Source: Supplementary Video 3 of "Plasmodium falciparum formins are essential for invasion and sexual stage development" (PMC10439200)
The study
The authors tag formins FRM1 and FRM2, which are actin-nucleating proteins, and remove, mislocalise or chemically inhibit them to test what they do in blood-stage parasites grown in human red blood cells.

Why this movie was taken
It is a second example of FRM1-HA parasites (NF54 diCre line) treated from ring stage with 100 nM rapamycin (the video legend says Rapalog), which excises the C-terminal FH2-domain region of FRM1. Late schizonts, the stage containing daughter merozoites (the invasive form), were filmed among red blood cells. Single panel, low-intensity brightfield, greyscale, no fluorescent marker. The dark material inside schizonts is hemozoin pigment. The printed clock runs from 0 to 6 min; the Results give 4 frames per second, which fits the frame count (the Methods say 4 s per frame). No scale bar is visible in the frames checked. Any coloured arrows were added by the authors.

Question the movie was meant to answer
How do FRM1-deleted schizonts and their merozoites behave, and how do neighbouring red blood cells respond, if at all?

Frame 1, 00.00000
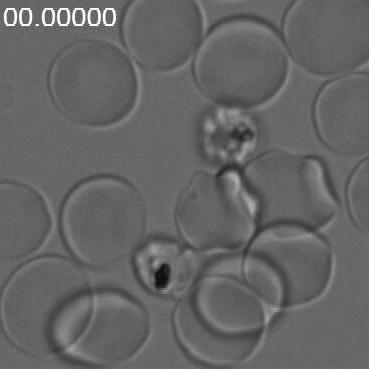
Two late-stage parasites sit among uninfected human red cells, and the system being tested is the handover from one host cell to the next. Normally a mature schizont, with daughter merozoites packed around spent hemozoin, breaks its vacuole and then the host membrane, scattering the merozoites. Each attaches to a red cell, often deforms it, reorients its apical end and enters through a tight junction driven by actin and myosin, after which the red cell commonly shrivels into a spiky echinocyte for a time. FRM1 is thought to nucleate the actin for that motor, so losing its FH2 region could leave egress and attachment working but stop entry.

The upper parasite looks like a mature schizont shortly before egress: bright grains, probably individual merozoites, ring a loose pigment mass in a compact, rounded body, with no merozoites clearly free around it. Whether its membranes are still intact cannot be told in brightfield. The lower parasite holds one dense hemozoin crystal mass and less distinct daughters, so its stage is less certain. Most red cells have smooth outlines, but two beside the upper schizont are already folded and indented. Those distortions precede any visible release, so they form the baseline and cannot be credited to merozoites.

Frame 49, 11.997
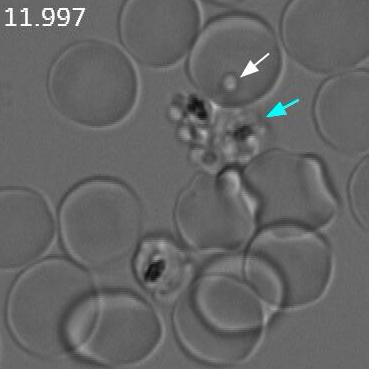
The upper schizont has egressed, so loss of the FRM1 FH2 region has not blocked release in this parasite. It stayed compact through 9.751 s, bulged on one side at 10.5 s and had burst by 11.25 s, so rupture took under a second. Such abruptness fits stored membrane tension released once proteases have weakened the host membrane and its cytoskeleton; in other work, egress stays explosive even without parasite actin-1 (PMC5557482). Many merozoites remain clumped near the burst site. Some border a newly exposed, very dense pigment mass, probably hemozoin in the residual body; the rest ring a second, fainter dark centre, which may be more pigment, shadow between packed merozoites or a second parasite.

One merozoite (white arrow) now overlies the adjacent red cell, whose outline remains smooth. It could be attached or simply lie above or below the cell, and it is too early to judge entry. The two folded neighbours have kept their shapes, confirming that baseline.

The lower parasite has not released merozoites. Its pigment has turned, most simply because the crystal or the parasite has rotated.

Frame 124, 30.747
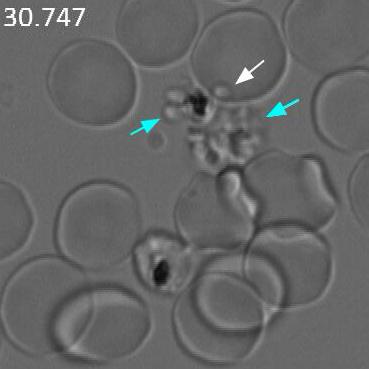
The merozoite at the white arrow stays with its red cell but shows no sign of entering. Over about 19 s it shifts gradually towards the cell margin beside the pigment, perhaps 1-2 µm if that cell is of normal width. It could be attached and rolling, or loosely held and drifting; brightfield cannot tell them apart. In normal invasions, host deformation usually begins within seconds of contact and entry follows within about half a minute (PMC7644091). Here the host outline stays smooth, with no clear indentation. That fits weak or missing motor force, but one merozoite does not prove it.

Most sibling merozoites remain clustered around the pigment (cyan arrows). One separates by 27.750 s, so they are not all permanently tethered; its bright-to-dark change is probably focus. Residual membranes or incomplete separation could hold the others, though slow dispersal is also possible.

The lower parasite remains unruptured, and its pigment keeps turning.

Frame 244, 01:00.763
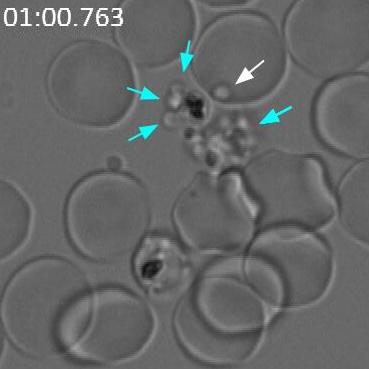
Contact with red cells still does not lead to entry. The white-arrow merozoite has stopped drifting and holds its place just inside its host's margin, roughly 49 s after it was first seen there. Such steadiness favours attachment over chance overlap, though brightfield cannot exclude overlap. It looks rounder, from a small tilt or a focus change, while its host stays smooth, with neither indentation nor spiking. That fits a parasite that can adhere but cannot engage its actin motor, although a block in reorientation or junction formation would look the same.

The separated body, probably a merozoite, drifts to the rim of another red cell by about 40 s and then stops. It stays put while that cell slides slightly beneath and past it, sometimes touching and sometimes leaving a gap, so it is not carried by the cell. It has more likely settled on the glass than attached to a second host.

Its siblings jostle beside the pigment (cyan arrows) but do not disperse, about 50 s after egress, so slow diffusion alone is a weaker explanation and residual tethering a stronger one. The lower parasite remains unruptured, with its pigment still turning.

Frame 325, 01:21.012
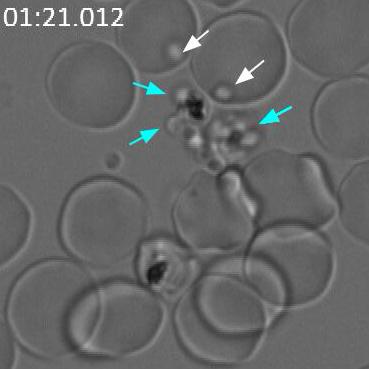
Another merozoite has come free of the residual cluster and met red cells without entering one. It separates from its sibling beside the pigment by about 1:07-1:11, overlies the red cell carrying the first marked merozoite by 1:12, lies on its margin by 1:14, then passes to the neighbouring cell and overlies it by 1:21 (new white arrow). Those few micrometres in about 14 s need no motor; Brownian motion or fluid drift could suffice, though gliding cannot be excluded. Whichever surface it touched, it did not hold on to the first cell. Both cells stay smooth.

Tethering in the cluster is therefore reversible for some merozoites, while others remain (cyan arrows). The first marked merozoite keeps its place, now about 70 s after it appeared there, strengthening the case for adhesion without entry.

The settled body beside the left-hand red cell still does not move with that cell. The lower parasite remains unruptured.

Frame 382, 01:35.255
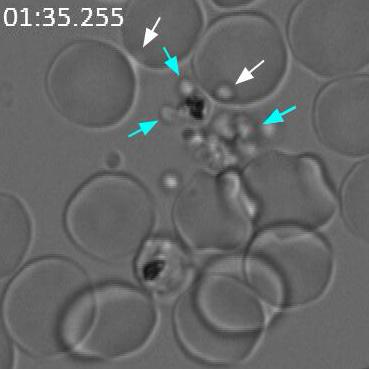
Two siblings now contrast sharply. The newcomer (second marked merozoite) does not settle on the upper-left red cell: it reaches the lower margin at 1:24, moves back over the cell by 1:27, and ends at the opposite margin by 1:33, perhaps 3-4 µm away, blurring until it is barely visible. It is probably leaving the focal plane; the host stays smooth, so nothing suggests entry. Its contact is at best weak and mobile. This formin-deficient merozoite may be rolling or drifting, and without a visible junction holding it, the movement does not establish motor-driven gliding.

The first marked merozoite behaves differently. It holds its place inside the upper red cell's margin throughout, now about 84 s after it appeared there, again without denting its host.

More merozoites are loose. One comes into focus at the edge of a folded red cell by 1:23 and then drifts clear; another separates from the cluster's far side around 1:30 and stays nearby. Others remain beside the pigment (cyan arrows), so residual tethering is partial and dispersal slow. The lower parasite is still unruptured.

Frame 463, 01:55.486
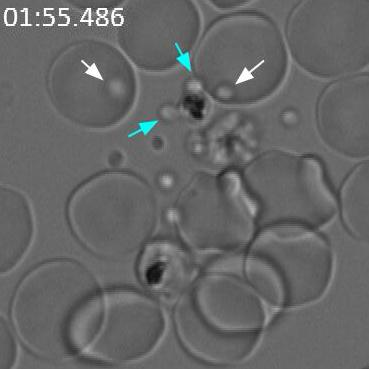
The second marked merozoite now leaves the upper-left red cell altogether, so any adhesion was reversible and never became a tight junction. Faint and out of focus, it drifts into the gap between cells, sharpens there by 1:48, and overlies the next red cell, its third, by 1:55. It lingers in the gap and fades in and out of focus, which suits passive drift better than directed gliding. The cell it left stays smooth and the new one shows no response yet, though overlap may not mean contact.

The first marked merozoite still holds its place after about 104 s, neither entering nor denting its cell, so contact strength may vary among these siblings.

Another merozoite passes over the nearer folded red cell around 1:42, then returns to its margin by 1:55; that cell's older folds would hide a small response. More merozoites leave the cluster, but many still ring its central residue, so release from it is gradual and incomplete. The lower parasite remains unruptured.

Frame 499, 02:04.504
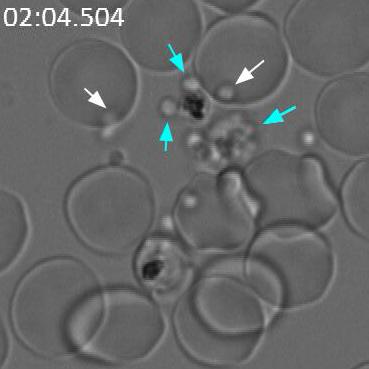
The second marked merozoite fails to hold its third red cell too. It slides towards the margin from 1:59 and blurs until it can no longer be made out by about 2:03, leaving the outline smooth. Disappearance by defocus is not entry. By 2:04 a body lies at that cell's lower edge (white arrow), but it may be a different merozoite, since one sat in the gap just beneath a second earlier. A continuous track of a single parasite is therefore uncertain from here on.

Another merozoite drifts from the gap onto the nearer folded red cell by 2:00 and overlies it for over 4 s without adding visible distortion. The first marked merozoite still holds its place, now about 113 s, neither denting nor entering its cell.

Beside the pigment, one merozoite shifts and turns but remains within about a body length (cyan arrow), as a flexible membrane tether or sticky contact would allow. Many still ring the main residue nearly two minutes after egress. The lower parasite remains unruptured.

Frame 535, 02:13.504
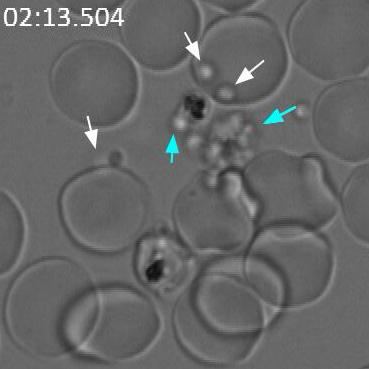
Another merozoite works free of the pigment and reaches a red cell, so separation from the residue is still going on more than two minutes after egress. It leaves the upper side of the pigment by 2:07, crosses the gap and overlies the rim of the cell carrying the first marked merozoite by 2:13, roughly 2-3 µm in 6 s, which drift alone could account for. The host margin beside it shows no clear indentation, but contact is only a second or two old. The earlier occupant still holds, now about 122 s, without entering.

Its neighbour by the pigment swings outward and then back in, which strengthens the case for a flexible tether.

At the left-hand upper red cell, two bodies separate clearly at 2:06, one inside its margin and one outside, confirming that more than one merozoite was there; both then blur away, leaving the cell smooth. The merozoite over the folded cell likewise slips off by 2:09, so that contact was also reversible or mere overlap. The lower parasite remains unruptured.

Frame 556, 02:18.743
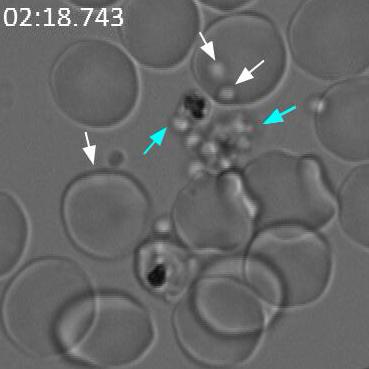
The merozoite that had just reached the upper red cell does not anchor at the rim. It slides about 1 µm inward by 2:15, fades almost completely at 2:17, then returns faintly at nearly the same place by 2:18. Coming back into view argues for bobbing out of focus above or below the cell rather than entry, and the host stays smooth. The first marked merozoite there still holds, now about 127 s, so sibling contacts again differ in stability.

Near the lower left-hand red cell, a bright body beside the settled dark one moves towards the cell and shows as a blurred spot just inside its margin by 2:17, so it has probably passed over the edge; the dark body stays in the gap. Another free merozoite reaches the rim of the right-hand red cell by 2:18, too recently to judge a response.

The merozoite beside the pigment still only wobbles, as a tether would allow. A small body sharpens beside the lower parasite, which remains unruptured, so it is probably a drifting merozoite from the first egress.

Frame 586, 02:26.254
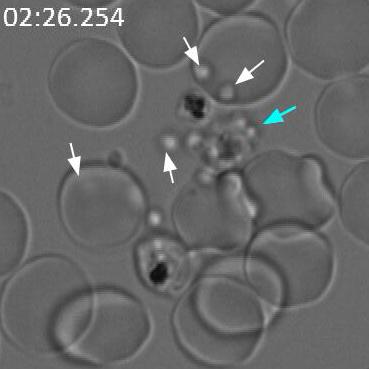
The merozoite that had wobbled beside the pigment comes free between 2:22 and 2:24 (cyan arrow, then white) and by 2:26 has drifted roughly a body length further into the gap. Its restraint was therefore a breakable tether or weak adhesion, and separation from the residue is delayed rather than impossible. The dense pigment body is now bare of clear daughters, while many siblings still ring the second, paler centre. Nothing shows whether the merozoite pulled itself loose or thermal jostling did it.

Contacts remain fleeting. At the right-hand red cell, the recent arrival moves from rim to interior by 2:22, then fades out within about 2 s with no indentation, which suggests loss of focus rather than entry. On the upper red cell, the mobile merozoite moves out, in and out again, ending near the rim: back-and-forth motion typical of a loose contact, not directed gliding. Its sibling holds at about 135 s, and the host stays smooth.

The left-hand red cell drifts up against the dark body, a passive encounter without a clear response yet. The lower parasite remains unruptured.

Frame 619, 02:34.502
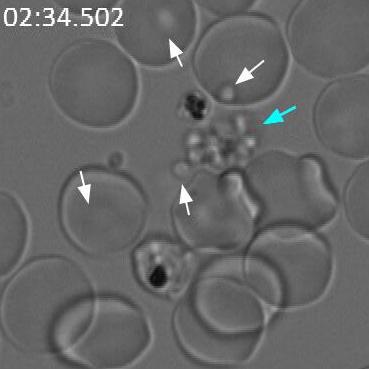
The mobile merozoite now abandons the upper red cell and crosses to the neighbouring one without entering either. It reaches the first cell's margin by 2:27, slips between the two by 2:29, and overlies the next cell, blurred, by 2:34. Both outlines stay smooth. Such exchange suits a merozoite that makes only weak contacts and never forms a tight junction, although drift above or below the cells would look similar. Its sibling still holds, now about 143 s, without denting the cell.

The merozoite freed from the pigment does not escape far. It moves through the gap, then turns back by 2:34 to the edge of the nearer folded red cell, close to the cluster. That wandering path favours passive motion over sustained gliding, and contact is too recent to judge.

The dark body stays put as the left-hand red cell shifts slightly, so their encounter left no evident bond. The cell's marked occupant is too faint to follow. Many merozoites remain clustered (cyan arrow), and the lower parasite is still unruptured.

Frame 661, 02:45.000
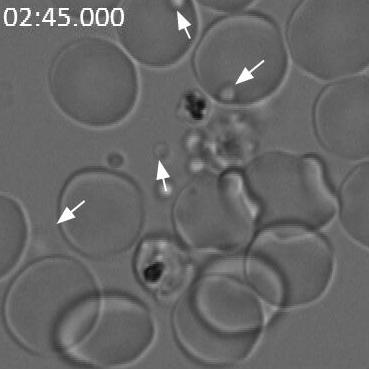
More merozoites wander loose two and a half minutes after egress, and again none enters a red cell. The one freed earlier lingers against the nearer folded cell until about 2:40, then retreats into the gap by 2:43. Its contact lasted only seconds and left the cell's shape unchanged. A second bright merozoite follows from the cluster side and lies close to it by 2:45, so which is which is uncertain between 2:39 and 2:43. Around the paler centre the other daughters look less distinct, from a mix of dispersal and defocus that I cannot separate.

The mobile merozoite wanders over the upper-left red cell: towards the edge of view by 2:38, back over the cell by 2:43, then away again. Such reversals again suit loose contact or drift rather than sustained gliding. Its sibling holds on the upper cell at about 154 s, without denting its host, so prolonged association alone has not led to invasion. A blurred newcomer crosses that same cell from 2:41 and reaches its lower edge by 2:45, without disturbing the outline.

A blurred body overlies the lower left-hand cell at about 2:35-2:37 and fades; by 2:45 a faint body lies in the gap beyond that cell's margin, so its occupant has probably slipped off. The lower parasite stays unruptured, its pigment still turning.

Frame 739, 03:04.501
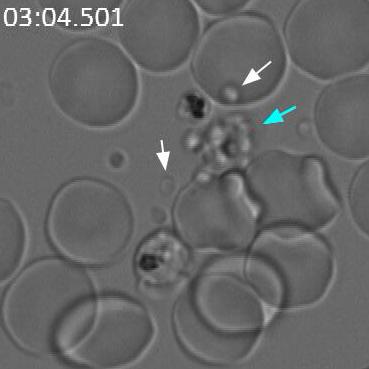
Well over two and a half minutes after egress, the residual cluster still keeps many daughters. They sharpen again around the residue by 2:48 (cyan arrow), so their fading at 2:45 was mainly defocus, not dispersal.

Another merozoite repeats the pattern of contact without entry. It lies at the upper red cell's lower rim from 2:46, slips off its outer side by 2:57, and is beside the right-hand red cell by 3:04. The first cell stays smooth, so any bond was brief and no tight junction held. Its sibling there holds at about 173 s without denting the host, showing again how unequal these contacts are.

The two merozoites in the gap wander near each other and change contrast together, bright then dark then faint, probably through a focus shift. One passes close to the left-hand cell around 2:51 and moves away, which suits drift. The mobile merozoite is last seen at the edge of view at about 2:52, so its fate is unknown.

The lower parasite remains unruptured. Its pigment swings round and a pale margin shows beneath its body from about 2:55, so the parasite is probably turning within its host cell.

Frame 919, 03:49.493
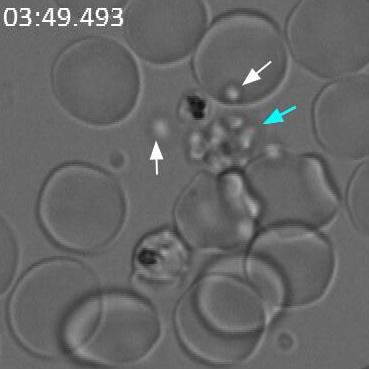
Contacts keep failing to become invasions more than three and a half minutes after egress. The longest-held merozoite stays inside the upper red cell's margin, now about 218 s, without denting it. Another comes into focus over that same cell at about 3:09, crosses its width to the opposite rim by 3:24, and then moves off into the gap. Some 15 s over one host with no change in its outline again looks like loose contact or drift.

A merozoite over the nearer folded cell lasts longer, shifting position from 3:12 to 3:38 before fading at 3:42; a body at the opposite margin by 3:49 may be the same one. No new indentation follows, so this looks like loose surface contact or overlap, not a tight junction. The marked gap merozoite approaches the upper-left red cell by 3:27, then reverses towards the pigment, again favouring drift over sustained gliding.

A body seen at the lower-right cell's rim at 3:12 probably drifts into open medium by 3:19, so at least some daughters disperse. Many still jostle around the residue, consistent with partial tethering. Uninfected red cells show no new spiking, and the lower parasite remains unruptured as its pigment turns.

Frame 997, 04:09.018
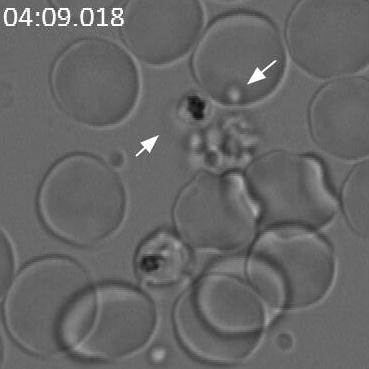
Four minutes after egress, merozoites still meet red cells without entering them. One moves from the upper rim of a folded red cell to overlie its interior by 3:56, sharpens and shifts across it by 4:02, then blurs and is lost by 4:09. On the other folded cell, a merozoite near the lower margin fades by about 4:06. A third comes into focus over the tilted lower red cell, then lies beyond its edge by 4:09. None leaves a clear new indentation, and the last is plainly outside, so weak contact or overlap fits better than a tight junction.

The marked gap merozoite fades, reappears by 3:59, and is back beside the cluster at 4:06 before fading again. That wandering return favours drift.

The longest-held merozoite persists at about 238 s; prolonged attachment, if that is what this is, still has not led to entry. In other work, merozoites stay able to invade for only seconds to minutes after release (PMC7644091), so this opportunity is narrowing. Many siblings remain around the residue, and the lower parasite is unruptured.

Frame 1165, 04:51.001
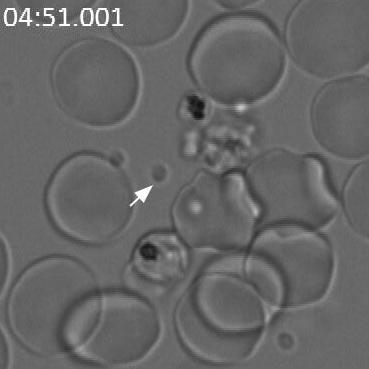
The longest-held merozoite now gives the clearest sign that contact has not become entry. It stays just inside the upper red cell's margin until about 4:26, then moves nearly 1 µm onto the rim within about 2 s and remains there, flattened against the membrane, to 4:51. That is roughly 280 s after it was first marked. The cell's edge shading changes as if it is tilting, so the merozoite was probably carried round on the surface. This supports real adhesion outside the host, which still shows no indentation or spiking.

The marked gap merozoite reaches the upper-left cell's rim by 4:29, then turns back and wanders towards the folded cell, again without holding. Another overlies that folded cell by 4:51, too recently to judge. Many siblings still ring the residue.

The lower parasite is unruptured. Its pigment shifts upward and the pale crescent beneath its body widens from about 4:44. The infected cell may simply have turned, exposing more host cytoplasm, though early pre-egress rearrangement is possible.

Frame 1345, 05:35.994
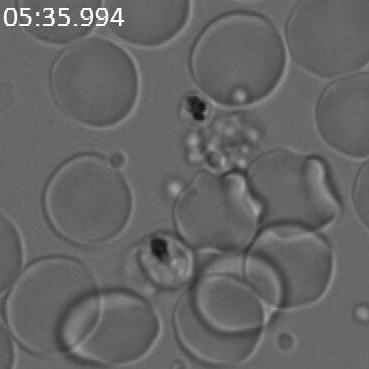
Five and a half minutes after the first parasite began to be filmed, its merozoites are still making surface contacts without visibly entering a red cell. The longest-held merozoite stays on the upper cell's rim until about 5:35, apart from one momentary dip inward near 5:15, then lies back inside the margin at 5:36 as that cell's edge shading evens out. A host rocking and carrying an attached parasite explains this better than entry, because the outline stays smooth after roughly 325 s of association.

The merozoite over the folded cell blurs by 4:58 and is gone by 5:06, leaving no new indentation. Several bodies in the gap come and go too quickly to track individually; one or more reach the folded cell's rim from 5:21, again without clear deformation. Others appear well away from the residue, so some dispersal continues, but many remain clustered.

The lower parasite is unruptured. Its body shifts about 1 µm, its pigment turns upward, and the pale crescent widens along its side. Rotation of an off-centre parasite within its host is likely, though rearrangement before egress remains possible.

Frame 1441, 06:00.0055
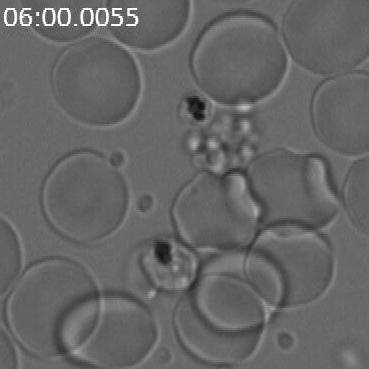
The movie ends about 5 min 50 s after egress with no visible invasion. The longest-held merozoite is back on the upper cell's rim by 5:38, dips slightly inward for a second or two at 5:44, then stays on the rim from 5:46, still associated after roughly 350 s. The cell's edge shading shifts with it, supporting an attached parasite rocking with its host, which shows no spiking. Another merozoite drifts off the nearer folded cell's margin into the gap; its bright-to-dark change is probably focus. Many siblings still ring the residue.

The lower parasite becomes more angular but does not rupture. Its pale crescent persists without progressing, favouring rotation over the start of egress. A small body sharpens at its edge, possibly a drifting merozoite.

Overall, release and contact occur without deformation or entry, consistent with FRM1's proposed role in powering invasion. Still, only one schizont ruptured, this movie has no control panel, and brightfield cannot separate motor failure from a junction defect.

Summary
A mature *P. falciparum* schizont bursts its vacuole and host membrane, releasing merozoites that must attach to a new red cell, reorient, form a tight junction and drive inward with an actin-myosin motor. FRM1 probably nucleates actin for that motor. The upper schizont, intact at 0:00, bulged at 10.5 s and had burst by 11.25 s, so release worked in this parasite. Most merozoites first stayed clumped near the pigment. Some separated gradually, from about 0:27 to beyond 2:40, and wandered over neighbouring cells, mostly for seconds and with reversals that suit drift. The first one to be marked stayed with the upper red cell from 0:11 to the end, about 350 s, moving between rim and interior as its host seemed to rock; a sibling freed at about 1:07 passed over three cells in under a minute. No merozoite visibly indented or entered a cell, and no red cell became newly spiky; the folded neighbours were folded before egress. Daughters beside the dense pigment body had all left it by about 2:24, but many still ringed a second, paler centre at 6:00. The lower parasite never ruptured.

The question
The movie answers partly. The upper schizont egresses, and its merozoites meet red cells without visible invasion. The longest contact leaves its host smooth at 1:35, 2:18, 3:49 and 6:00. The neighbours show no clear deformation or echinocytosis; small responses on the folded cells could be missed. The paper's FRM1-HA example of successful invasion (Supplementary Video 1) looks very different: merozoites spread within seconds of egress, red cells are deeply deformed by 20-35 s and spiky cells follow within minutes. The other treated example (Supplementary Video 2) again keeps merozoites clustered, with none seen to enter in the frames sampled. This fits a failure after initial contact and before entry when FRM1's FH2 region is lost. It does not by itself prove an FRM1-specific defect: these are single schizonts, excision was not checked in this cell, and brightfield cannot reliably separate attachment from overlap or motor failure from failed reorientation or junction formation.

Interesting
1. Lasting contact without echinocytosis. In other work, merozoites lacking myosin A attach without deforming the host yet can still trigger echinocytosis (PMC7644091), and merozoites lacking actin-1 make sustained contacts that rarely deform it (PMC5557482). The host still smooth after about 350 s might mean this merozoite stalled earlier, before rhoptry discharge or junction formation. Confidence is low, from one cell. Calcium-dye-loaded red cells and RON4 staining, beside cytochalasin D and untreated controls, would test it.

2. Merozoites stay clustered for nearly six minutes, although some break free. Merozoites lacking actin-1 likewise egress explosively but often stay joined to each other and to the food vacuole, through incomplete cytokinesis (PMC5557482). That makes residual plasma membrane a good candidate here, with sticky surfaces an alternative; whether FRM1 loss causes it is uncertain from this movie. Membrane dyes, electron microscopy and dispersal counts in treated and untreated schizonts would help.

3. The lower parasite's pale margin lies to one side at 0:00, beneath it from about 2:55 and on the opposite side by 6:00, as its pigment turns. An off-centre parasite turning with its host is likely, with moderate confidence; swelling before egress is less so. Three-dimensional imaging with host and vacuole membrane markers would distinguish them.

